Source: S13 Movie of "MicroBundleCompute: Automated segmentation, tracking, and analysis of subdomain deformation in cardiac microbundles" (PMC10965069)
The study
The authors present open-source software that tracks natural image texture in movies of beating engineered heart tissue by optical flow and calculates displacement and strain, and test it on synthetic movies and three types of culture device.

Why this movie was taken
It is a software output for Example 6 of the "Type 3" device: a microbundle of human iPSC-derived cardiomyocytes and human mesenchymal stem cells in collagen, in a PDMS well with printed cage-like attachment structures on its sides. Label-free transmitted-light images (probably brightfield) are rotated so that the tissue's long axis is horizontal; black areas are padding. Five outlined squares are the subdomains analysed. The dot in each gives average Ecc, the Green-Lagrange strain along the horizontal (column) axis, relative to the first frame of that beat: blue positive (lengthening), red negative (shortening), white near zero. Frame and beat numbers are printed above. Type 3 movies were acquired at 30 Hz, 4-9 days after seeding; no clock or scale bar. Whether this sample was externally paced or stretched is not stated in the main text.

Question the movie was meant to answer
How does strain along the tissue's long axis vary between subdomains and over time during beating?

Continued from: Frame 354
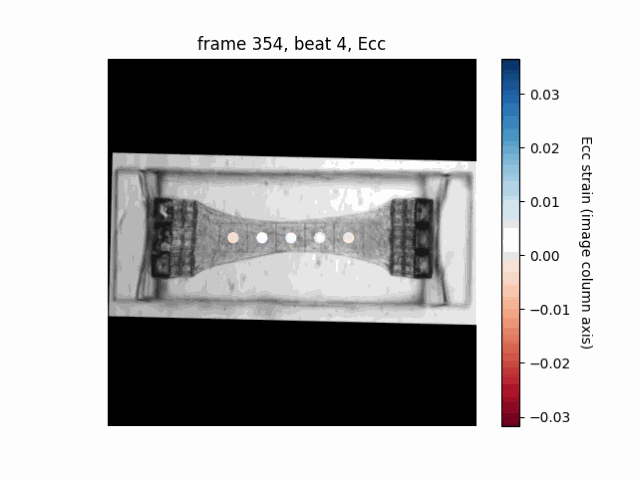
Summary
Human iPSC-derived cardiomyocytes contract a collagen strip held between two attachments. These yield only slightly, moving inward by about 0.2% of the strip's free length in total, so the muscle works largely against itself. Five contractions occur in about 9.8 s (frames 74-366 at 30 Hz). They peak near frames 103, 166, 221, 279 and 336, at intervals of 1.8-2.1 s (about 31 beats per minute).

In each beat, one end region shortens by about 3% and the other by nearly 2%. The waist stretches by about 3.5% and its neighbour toward the weaker end by about 3%, while the fourth region stays near zero. The waist also swings sideways by about 3% of its width. Contraction takes about 0.2 s to build, probably as calcium release recruits crossbridges. Relaxation takes about 0.4-0.5 s in the middle three beats, but about 0.65 s in the first and fifth, where the strip and attachments hold at roughly a quarter to 40% of their peak movement for about 0.2 s before letting go. The middle then recoils elastically, and the tissue rests for about a second. No lasting stretch was measurable after any beat; after the fifth, all regions were near rest by frame 356 and stayed there until the movie ended.

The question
The movie clearly shows that strain along the axis varies between regions and over time. Frame 163 shows the spatial pattern: both ends shortened, waist and neighbour stretched, fourth region near zero. Frames 74 and 265 show near-zero strain at rest, and 290 and 351 show uneven recovery. The ranking near peak recurs in all five beats.

The cause is answered only partly. Strain cannot separate weak contraction from soft matrix, thin cross-section or late activation, and a stretched region may still be generating force. Each dot is a regional average on a scale with steps of about 0.2%, with zero reset every beat, so differences of a few thousandths and slow drift in resting length remain uncertain.

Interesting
1. The neighbour stretches before the waist, then slows and is overtaken, in all five beats. Its cardiomyocytes may activate late, or its collagen may stiffen when taut. I am confident of the order but not the cause. Fast calcium imaging, then stretching the strip with myosin blocked, would separate these.

2. Two of the five relaxations pause at low force across the whole strip. I am confident of the pause, because strain, tissue displacement and attachment position all show it, but the cause is a guess: late calcium release, slow reuptake or slow crossbridge detachment. In rat engineered heart tissue, aftercontractions induced by 4-aminopyridine were abolished by inhibiting ryanodine receptors or the sodium-calcium exchanger (PMC4160570). Calcium imaging over many beats, with and without such inhibitors, would test whether a milder form occurs here. The end that shortens most also tends to ease first, but only by a frame or two, and in the second beat by none, so faster local calcium clearance needs imaging well above 30 Hz.

3. The five regions together lengthen during contraction although the attachments move slightly inward, so unmeasured tissue must shorten. Texture movement places this mainly between the weaker-shortening end and its cage, at about 2%, with little beside the other cage. The weaker end may therefore not be weaker, only contracting closer to its attachment. I am fairly confident of the net shortening and moderately of its place, because the movements are below one pixel. Adding subdomains from cage to cage in the original images would test this; softer attachments should reduce the internal stretch.

